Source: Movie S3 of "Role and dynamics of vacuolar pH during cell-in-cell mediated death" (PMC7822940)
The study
The authors use cultured human epithelial and cancer cell lines that form cell-in-cell structures by entosis, in which one cell is enclosed in a vacuole (the entotic vacuole) of another. They follow vacuolar pH, LC3 on the vacuole and the fate of the inner cell by time-lapse microscopy.

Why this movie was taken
It belongs to the part that follows LC3 and pH together in MCF10A cells (non-transformed epithelial) stably co-expressing keima and EGFP-LC3. No drug treatment is mentioned for it. Keima is a ratiometric pH sensor: signal excited at 440 nm is shown green and at 550 nm red, so green means near neutral, orange/yellow intermediate and red acidic. GFP-LC3 is shown purple. The four panels appear to be, left to right, keima merge, GFP-LC3, keima plus GFP-LC3, and DIC; they carry no channel labels. Epi-fluorescence, ×20 objective, about 10 min per frame; printed clock 0 to 565 min. No scale bar in the frames.

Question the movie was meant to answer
How do the keima signal, the distribution of GFP-LC3 and the appearance of the inner cell change over time, and how are any changes related in timing?

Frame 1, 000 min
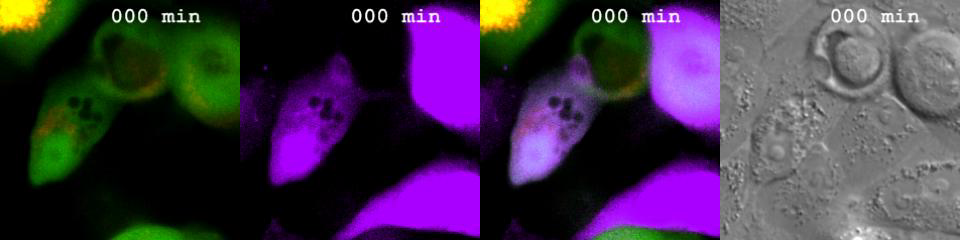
Entosis places one living epithelial cell inside another, enclosed in an entotic vacuole made from the host's plasma membrane. In earlier work, inner cells stay alive for hours and may divide or escape, but many die once the host lipidates LC3 directly onto the single vacuole membrane and lysosomes fuse with it. This movie asks how these steps are ordered: keima reports pH, while GFP-LC3 should shift from diffuse to a ring if LC3 is recruited to the vacuole.

At the start, a round inner cell with a distinct outline sits within a vacuole, with a crescent of space beside it in DIC, so it is engulfed and has not disintegrated. The surrounding cytoplasm gives a largely neutral keima signal. The inner cell is dimmer with a faint orange-brown cast, perhaps slight acidification or simply its own acidic lysosomes; one frame cannot separate these. No GFP-LC3 ring marks the vacuole, although its signal here is very weak. The elongated neighbour, which may be part of the host, holds diffuse GFP-LC3, LC3-free vacuoles, and a redder keima patch beside its nucleus, probably lysosomes containing keima delivered by autophagy. GFP-LC3 levels differ greatly between cells, and the brightest are saturated, so distribution matters more than brightness.

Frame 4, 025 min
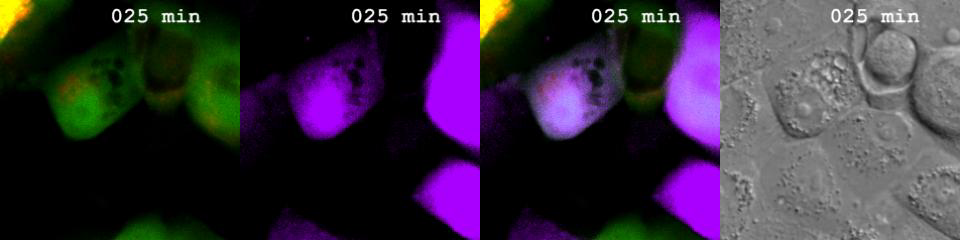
Over these 25 minutes the entotic pair stays in its early state while the cells around it remodel. The inner cell is still round, sharply bounded and finely textured in DIC, and its dim, faintly orange-brown keima signal is not measurably redder, so neither clear further acidification nor breakdown has begun. The LC3-rich neighbour pulls in its tapered rear and becomes compact, its nucleus and vacuoles moving toward the pair. That is ordinary epithelial motility, probably actomyosin-driven. The pair now looks narrower and longer, perhaps squeezed between this neighbour and the large round cell, while the fluid space around the inner cell changes shape.

A thin strip of GFP-LC3 lies along one flank of the vacuole, but it is continuous with the neighbour's cytoplasm and does not close into a ring, so I read it as overlapping cytoplasm rather than LC3 recruitment. The keima-positive, LC3-poor rim and a clearer DIC border suggest that the neighbour is a separate cell, not the host, though this remains uncertain.

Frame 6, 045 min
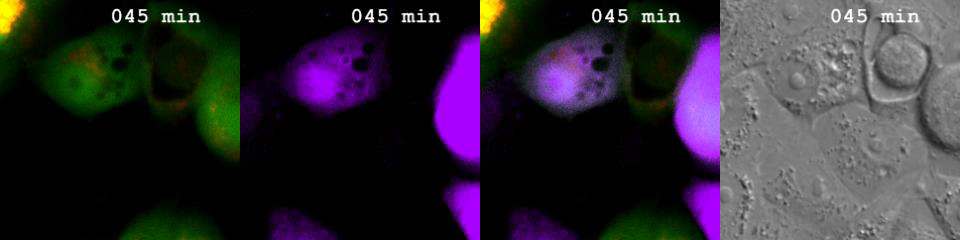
The inner cell is still intact and the entotic vacuole has not visibly matured. In DIC the inner cell keeps a smooth, round outline and fine texture, and its keima signal stays dim with only a faint reddish cast. The clear space beside and beneath it looks somewhat wider and remains dark for keima, as expected if the inner cell's membrane is not leaking. This may reflect fluid entry or the inner cell shifting and rounding up, and it weakens my suggestion that the pair was being squeezed.

Small orange-red keima deposits persist in the thin rim under the vacuole. They are probably host lysosomes close to the vacuole, but nothing shows that they have fused with it. The LC3 strip along its flank has faded rather than extending into a ring, which supports overlapping cytoplasm.

The LC3-rich neighbour has flattened, so its dimmer GFP-LC3 probably reflects a thinner cell. Its vacuoles are rounder and fewer large ones stand out, perhaps through fusion, still without LC3 rims.

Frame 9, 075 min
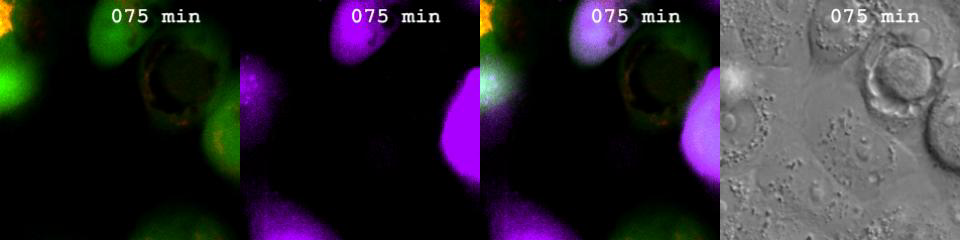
The entotic vacuole changes shape before any LC3 ring or clear acidification. It keeps a mostly smooth wall through 65 min. Then, within one 10-minute step, its border becomes crinkled and scalloped in DIC, and the dark space around the inner cell turns irregular. The vacuole membrane has probably gone slack through fluid loss, or been deformed by host cytoskeleton or vesicles joining it. Blebs from the inner cell could look similar. The inner cell itself stays round and sharply bounded, with dim keima that is no redder, so it shows no clear sign of breakdown.

A second, elongated vacuole with its own boundary in DIC lies along the flank of the entotic vacuole. Its keima is already more red than neutral by 65 min, while the inner cell is still mostly neutral, so it is probably a separate acidic host compartment such as a large lysosome. Smaller orange-red deposits line the flank and base, as if host lysosomes were gathering there, but fusion is not demonstrated.

The LC3-rich neighbour migrates away and its cell body leaves the pair behind, strongly supporting that it is not the host. The remaining host rim has almost no detectable GFP-LC3, so weak LC3 recruitment could be missed.

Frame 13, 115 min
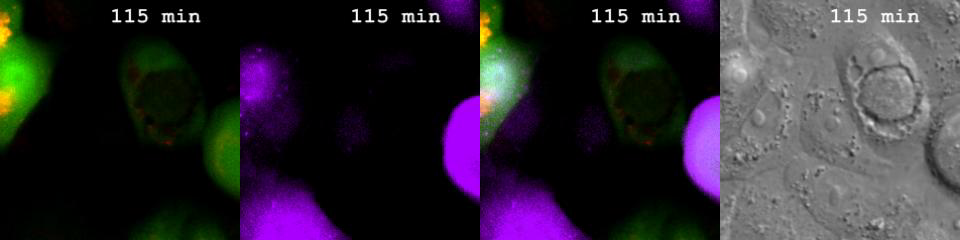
The entotic vacuole loses most of its fluid and closes down onto the inner cell. The dark, keima-free space narrows over successive frames, and by 105 to 115 min the vacuole border fits closely around an inner cell of roughly unchanged size. Small clear, keima-free vesicles now stud the host cytoplasm along the scalloped wall. This favours fluid and membrane leaving the vacuole as the cause of the earlier crinkling, probably by ion and water export with surplus membrane pinched off, though the vesicles could equally be endosomes or folds seen in section. The inner cell stays round and textured, and its keima is dim without turning red, so shrinkage precedes any clear acidification or breakdown.

The elongated side vacuole draws in to a rounded profile between the entotic vacuole and the host nucleus. It holds red keima while the inner cell does not, so it is an acidic compartment of the host's own rather than a fragment with the entotic vacuole's present contents. Other red deposits cluster at the base, consistent with lysosomes.

The host is now a separate oval cell with its nucleus at one pole. Host GFP-LC3 is barely detectable and forms no ring, whereas a brighter neighbouring cell shows LC3 puncta, probably autophagosomes.

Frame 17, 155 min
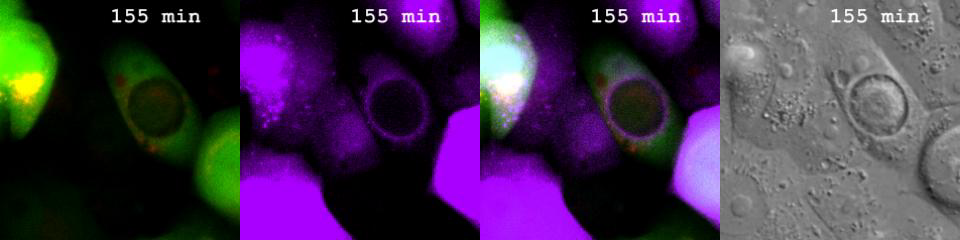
The host has now recruited LC3 to the entotic vacuole: a thin, continuous GFP-LC3 ring encircles the inner cell at 155 min. All cells look brighter in this frame, so exposure or scaling probably changed and weak LC3 could have been present earlier. Still, the ring outshines the host cytoplasm just outside it, whereas at 145 min the host's nuclear pole was faintly visible and no ring was, favouring real recruitment. From other work, V-ATPase recruits ATG16L1, which lipidates LC3 directly onto single membranes, and LAMP1 reaches entotic vacuoles before LC3 does (PMC9082624).

The earlier closure was not final. Fluid space reopens on the nuclear side by 135 min and the beaded, crinkled wall becomes smooth by 145 min, perhaps as the small vesicles fuse back. By 155 min the gap has closed again as the vacuole wall draws in and the inner cell, slightly wider, fills it. The inner cell's keima is no redder at 145 min than in the first hour. It is modestly more acidic at 155 min, even allowing for the brightening, so mild acidification and LC3 appear within the same 10 minutes. In DIC the inner cell changes too: until 145 min a dense, evenly textured ball, it now begins to show a concentric inner outline. It remains round and sharply bounded.

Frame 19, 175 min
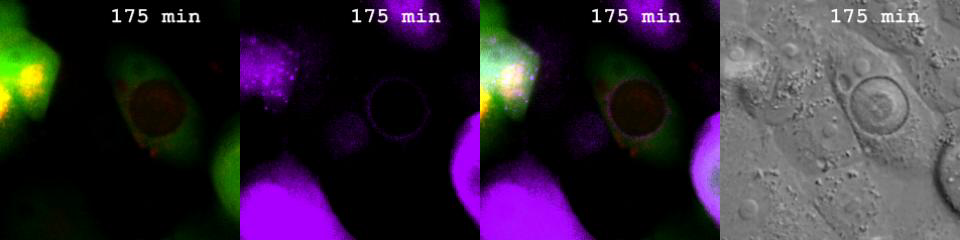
The inner cell acidifies clearly while the LC3 coat is at its height. Between 155 and 165 min, with brightness unchanged, its keima shifts from mainly neutral to equal neutral and acidic signal, and the GFP-LC3 ring becomes strongest and most continuous. By 175 min the keima is dull red. Every cell dims in that frame, which exaggerates the loss of the neutral component, but the acidic component barely falls, so acidification is continuing. The ring also looks weaker at 175 min, yet it stands out while host cytoplasm drops below detection, so LC3 has not obviously left the membrane. V-ATPase, with lysosome fusion, probably supplies the acid. Because keima presumably sits inside the inner cell, the shift suggests that its own cytosol is acidifying, through a failing membrane or lost pH control.

The inner cell changes structurally at the same time. Its dense, opaque look gives way by 165 min to pale contents with a clearly outlined round centre and nucleolus-like spots, presumably its nucleus, and it fills the smooth, round vacuole. Swelling and dilution of its cytoplasm as it dies would look like this, and transient LC3 recruitment just before inner-cell killing is known in MCF10A cells (PMC9082624). No death marker is present, so this is a guess. The cell has not fragmented.

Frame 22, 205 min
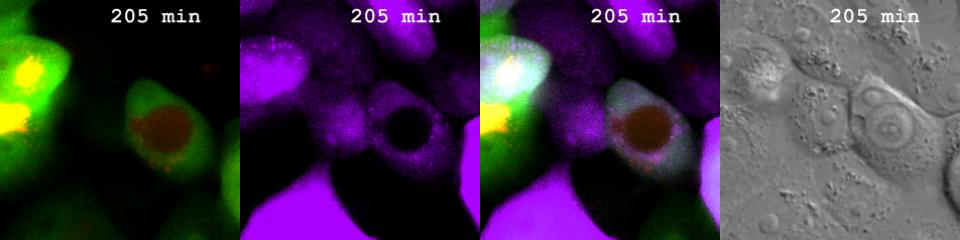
The host vacuole loses its continuous LC3 coat while its contents go on acidifying. The GFP-LC3 ring thins by 185 min and is barely traceable at 195 min, at much the same overall brightness as 175 min, so this fading is probably real release. At 205 min every cell looks brighter, so exposure or scaling probably changed again. Host cytoplasm is now easily seen, yet no sharp ring outshines it as at 155 to 165 min. Instead, LC3 lies in puncta and patches near the vacuole, perhaps remnants of the coat or separate autophagosomes. Delipidation by ATG4 enzymes could release LC3; ATG4D recycles it in another single-membrane pathway (PMC8567314). Focus drift may contribute.

The inner cell's keima becomes more uniformly red through 195 min, and its more orange look at 205 min probably reflects the brightness jump, not a return toward neutral. The red lobe on the flank is the separate acidic side vacuole, visible in DIC and now pressed against the entotic vacuole.

In DIC the vacuole border softens, but the inner cell keeps a round outline and nucleus-like centre, so acidification still precedes disintegration. The host shortens into a compact oval, and the entotic vacuole narrows with it, by about a tenth in diameter, probably by squeezing into a taller shape.

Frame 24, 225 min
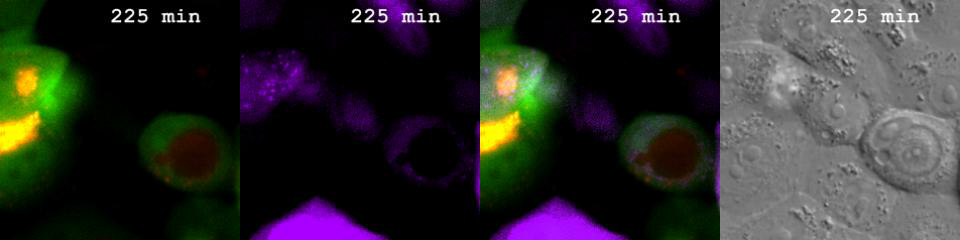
The pair settles into a stable acidic state, with the inner cell acidified but not yet broken down. Its keima stays uniformly dull red, darkening at 225 min only as all cells dim. In DIC it keeps a round border and a nucleus-like centre with nucleolus-like spots, and its profile stays small while the host is compact. Degradation therefore lags well behind acidification.

At 215 min, with host GFP-LC3 still easily visible, the cytoplasm meets the vacuole without a sharp ring and only scattered puncta remain. This supports real loss of the continuous LC3 coat after 165 min; the dimmer 225 min frame adds little.

The red side vacuole remains a distinct rounded compartment in DIC and an LC3-free hole, close against the entotic vacuole. Because it was acidic long before the inner cell was, it is more likely a large host lysosome or autolysosome than a bud carrying acidified inner-cell keima. The host rounds up and shifts position, its nucleus still pressed to one side.

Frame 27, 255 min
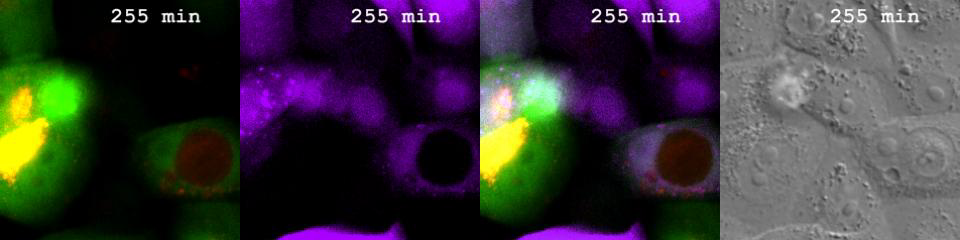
The host spreads back out, and the acidified inner cell flattens with it without breaking down. The compact oval host becomes a broader, angular cell with softer DIC relief, so its cytoskeleton and adhesion still work despite the acidic load. The vacuole's profile widens by about a fifth between 215 and 255 min, reversing its earlier narrowing. This is probably a change of shape under the thinning host rather than swelling. The inner cell keeps a round border and nucleus-like centre with nucleolus-like spots, and its keima stays dull red; the browner look at 255 min comes with a brightening of every cell. Acid alone has therefore not brought visible digestion about 80 minutes after clear acidification, perhaps because hydrolase delivery is limiting.

At 255 min host GFP-LC3 is easily seen but meets the vacuole without a brighter ring, again supporting coat loss. The inner cell is dark in this channel, through low expression or acid quenching of EGFP, so its own LC3 cannot be judged.

The acidic side vacuole flattens at 235 min and is rounded again by 255 min at much the same size, so it is being deformed by the moving host rather than resorbed. Its keima looks patchier beside small red deposits.

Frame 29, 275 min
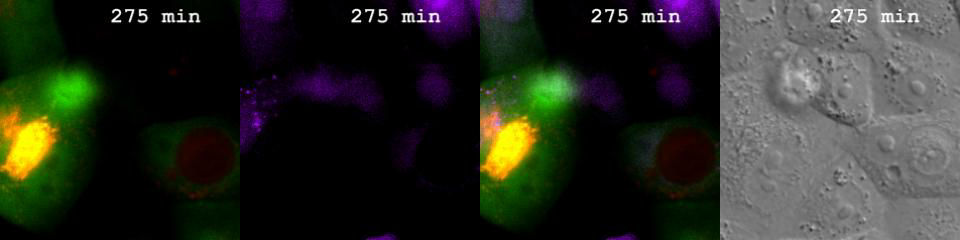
The entotic pair holds at the acidified but undigested stage, with no new step in vacuole maturation. The inner cell keeps its size, round border and nucleus-like centre with nucleolus-like spots in DIC, about 100 minutes after clear acidification. Its keima stays red. The darker look at 275 min comes with dimming of every cell, so it does not show a further pH drop or loss of the protein to proteolysis.

At 265 min, while host GFP-LC3 is still easily seen, the cytoplasm borders the vacuole without a brighter ring, so the LC3 coat has not returned. The near-blank 275 min signal cannot test this.

The small side vacuole stays sharp-edged and about the same size, and red keima deposits remain around it and along the vacuole's base. The host stays spread and angular, and the neighbour touching it tightens into a more sharply bordered shape, probably through ordinary contraction and contact remodelling. The host therefore appears healthy while carrying the acidic vacuole.

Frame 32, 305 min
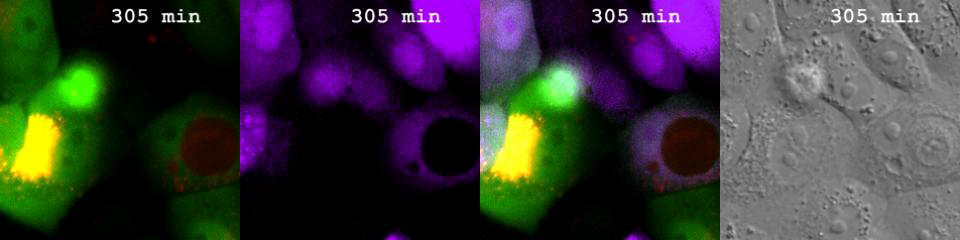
The inner cell remains acidified but undigested, now about 130 minutes after clear acidification, so low vacuolar pH still has not led to visible breakdown. In DIC it keeps its size, round border and nucleus-like centre with nucleolus-like spots. Its keima stays red, and the browner tone at 305 min accompanies a brightening of every cell, so it is not evidence of neutralisation.

That brighter frame gives a better LC3 test: diffuse host GFP-LC3 surrounds the vacuole, but no distinct membrane ring outshines it. A faint LC3 patch beside the side vacuole at 285 to 295 min could be a local remnant or an autophagosome. The LC3 coat therefore appears transient, while acidity persists, presumably because V-ATPase keeps pumping.

The side vacuole persists as an LC3-free hole with red keima, at a steady size. The host's angular outline softens toward an oval, probably through ordinary changes in contractility and cell contacts rather than injury.

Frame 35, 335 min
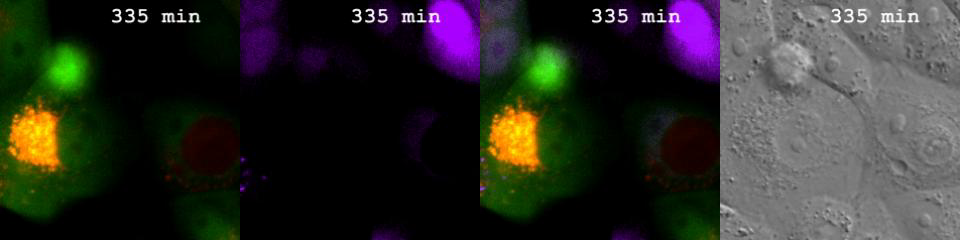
The entotic vacuole stays acidic without visible digestion, now about 160 minutes after clear acidification. The inner cell keeps its size, round border and nucleus-like centre with nucleolus-like spots in DIC, and its keima remains red. At 335 min all cells dim, and even the large keima-filled lysosome cluster in an unrelated neighbour turns from yellow to orange as its saturation eases, so colour shifts between bright and dim frames should not be read as pH changes.

The bright frames at 315 and 325 min test LC3 well: host cytoplasm clearly outlines the vacuole, but no brighter membrane ring returns, adding support for a transient coat.

The side vacuole remains an LC3-free hole through 325 min, and in DIC its profile changes from rounded to a slanted, narrower shape. It is perhaps losing fluid or being compressed as the host reshapes, though focus could contribute. Red keima deposits persist beside it and along the host's base, probably lysosomes, with no demonstrated fusion.

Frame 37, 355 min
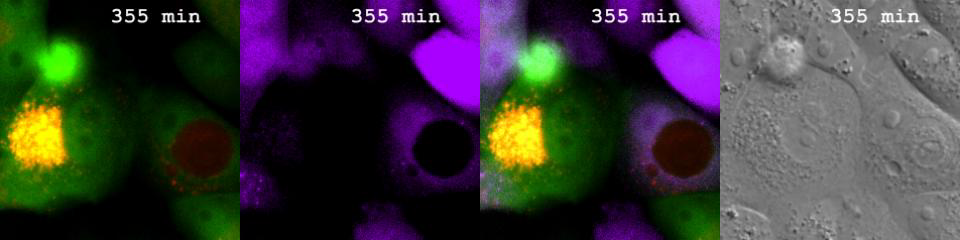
The inner cell stays acidified but undigested, now about 180 minutes after clear acidification, so the vacuole remains stalled at this stage. Its keima stays red; the browner tone at 355 min comes as every cell brightens, including the neighbour's lysosome cluster, so it does not indicate neutralisation. In DIC its size and concentric, nucleus-like centre persist, with no clear collapse.

At 355 min, host GFP-LC3 meets the vacuole as diffuse cytoplasm without a continuous brighter ring. A few puncta lie at or near its edge, perhaps autophagosomes or small coat remnants. LC3 therefore seems unnecessary at high density for keeping the vacuole acidic, though low-level membrane LC3 could be missed.

The side vacuole looks rounder at 345 min and slanted again at 355 min while remaining an LC3-free hole. Its earlier narrowing is thus better read as reversible deformation or focus than as fluid loss. The LC3-rich neighbour advances toward the host, probably by ordinary migration, and the host stays spread and intact.

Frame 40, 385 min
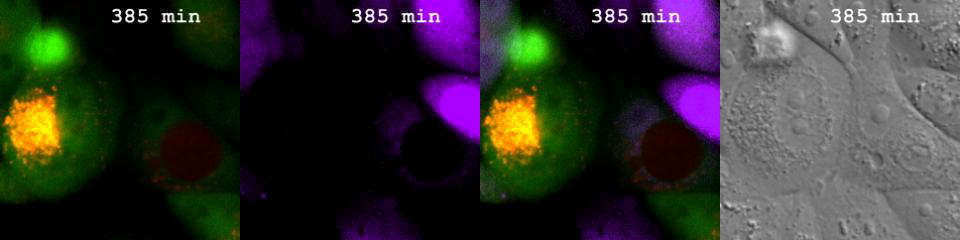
The vacuole stays acidic about 210 minutes after clear acidification, while the inner cell's texture slowly coarsens. The inner cell keeps its diameter and its red keima signal, and the darker look at 385 min comes as all cells dim, so it indicates neither further acidification nor keima loss. In DIC its contents are more granular than an hour or two before, although its round, nucleus-like centre is still clear at 385 min. The rest of the field has not become grainier, so focus alone is a poor explanation. This may be early internal breakdown without loss of volume, although granules of the host cytoplasm above or below the vacuole could add to it.

Host GFP-LC3 is easily seen through 375 min and still shows no continuous brighter ring. The faint rim under the vacuole at 385 min is probably thin host cytoplasm. The side vacuole persists, and red keima deposits lie along the host's base beneath the vacuole, consistent with nearby lysosomes whose fusion cannot be resolved.

The LC3-rich neighbour draws out into a wedge whose edge presses close to the vacuole-bearing side of the host, probably by ordinary migration, while the host stays spread and intact.

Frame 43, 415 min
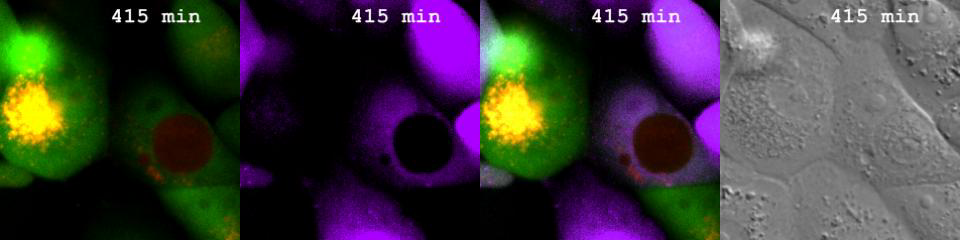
The vacuole stays acidic about 240 minutes after clear acidification, and the inner cell goes on coarsening without shrinking. It keeps its diameter and round border, and its keima remains uniformly red; the browner tone at 415 min comes as every cell brightens, so it does not show neutralisation. In DIC the granularity around its nucleus-like centre is now nearly half again what it was at 255 min, although the host is still flat and the rest of the field is little changed. A focus change alone therefore explains it poorly. Slow breakdown of the cytoplasm is likely, but the cell has not fragmented.

At 415 min, visible host GFP-LC3 again borders the vacuole as cytoplasm without a continuous brighter ring, so the coat has not returned. The side vacuole is a small, round, LC3-free hole holding red keima, still a separate acidic compartment.

The LC3-rich neighbour retracts its wedge and rounds its edge, easing away from the host, so its earlier advance was temporary. This is probably ordinary protrusion and contraction, with no visible effect on the vacuole.

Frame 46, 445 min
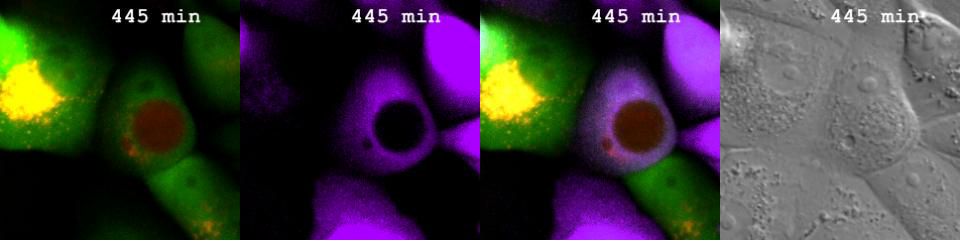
The host contracts from a spread cell to a compact pear shape, and the acidic vacuole narrows with it. The keima-filled profile and the matching LC3-free hole shrink together in small steps, by roughly a seventh in diameter by 445 min. The vacuole was similarly narrow when the host was compact at 205 to 215 min and widened when the host spread. The narrowing is therefore best read as the contents rounding up from a flattened shape, not as a first loss of volume, although some fluid export cannot be excluded. Keima brightens inside the narrower profile, as expected if the same contents stand taller, and stays acidic, so there is no sign that the sensor is being lost.

The inner cell's DIC texture is coarse, and its nucleus-like centre and vacuole border are harder to trace, partly because thicker host cytoplasm now surrounds it. Slow internal breakdown probably continues.

Host GFP-LC3 forms a broad cytoplasmic band around the vacuole, brighter probably because the host has thickened, with no sharp membrane ring. The small acidic side vacuole persists. The LC3-rich neighbour extends a pointed protrusion to the host's flank.

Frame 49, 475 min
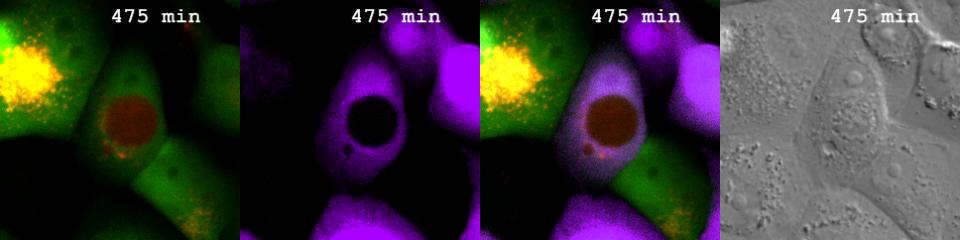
The inner cell holds its narrowed profile while the host stays contracted: the keima-filled area and the matching LC3-free hole keep the same diameter from 445 to 475 min, about 300 minutes after clear acidification. Narrowing that stops with the host's contraction fits a change of shape better than a steady collapse. Its keima stays red, so the acidic pH is maintained and the acid-stable sensor remains inside. In DIC the contents become coarser still, with granules gathered around a smoother centre, so slow internal breakdown without volume loss is likely.

Host GFP-LC3 is brightest in a cap that overlaps the host nucleus in DIC, fitting the known nuclear pool of GFP-LC3, and no sharp ring forms on the vacuole. Red keima puncta cluster between the side vacuole and the entotic vacuole, consistent with nearby lysosomes, but no fusion is visible.

The host lengthens and shifts sideways, carrying its vacuoles along, while the LC3-rich neighbour withdraws its protrusion and another LC3-positive cell moves in beside the host's nuclear pole.

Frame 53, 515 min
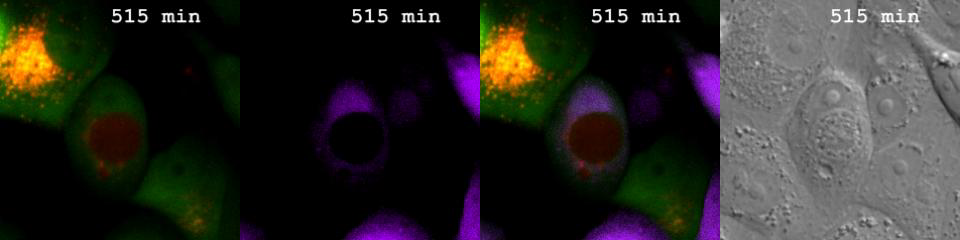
The entotic vacuole holds its acidic plateau, now about 340 minutes after clear acidification, with no visible loss of volume. The inner cell's keima profile and the matching LC3-free hole keep their diameter. Keima stays red, and its darker look at 515 min comes as every cell dims. In DIC the vacuole border sharpens again at 515 min around coarse, granular contents that ring a smoother centre. This fits slow internal breakdown inside an intact vacuole, although the sensor has not been lost.

Host GFP-LC3 forms no membrane ring while still visible through 505 min; at 515 min it remains mainly in the cap over the host nucleus. The side vacuole and adjacent red keima deposits persist.

The host retracts its tapered nuclear pole, mostly between 505 and 515 min, and becomes a compact oval, probably by actomyosin contraction. The LC3-positive cell beside it flattens, leaving its nucleus brighter than its thinned cytoplasm.

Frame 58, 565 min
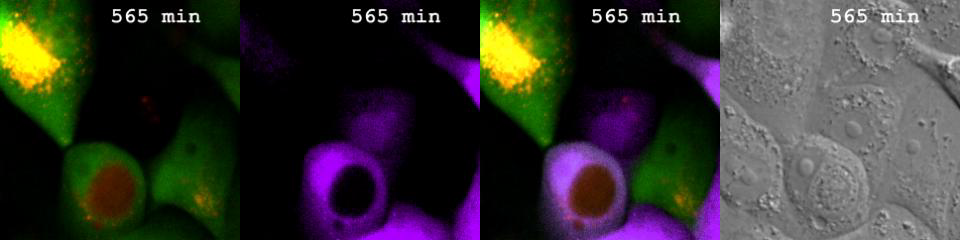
The movie ends with the inner cell still held in an acidic vacuole, not completely digested about 390 minutes after clear acidification. Its keima stays acidic, with the browner tone from 535 min accompanying brightening of all cells. The vacuole changes from round to slightly oval, narrowing across the side facing the host nucleus while its length holds. Compression by the rounding host probably explains this better than renewed volume loss. DIC still shows coarse contents within a clear boundary, and the small acidic side vacuole persists.

Bright host GFP-LC3 again shows no sharp membrane ring; the brightest region is still the cap over the host nucleus. The host moves away from its keima-rich neighbour, which tapers to a point beside it, probably through retained adhesion.

Overall, a transient LC3 coat appears around the start of acidification, together with a change in the inner cell from opaque to pale with a visible nucleus. The coat is lost soon afterwards, and visible coarsening of the contents follows only hours later.

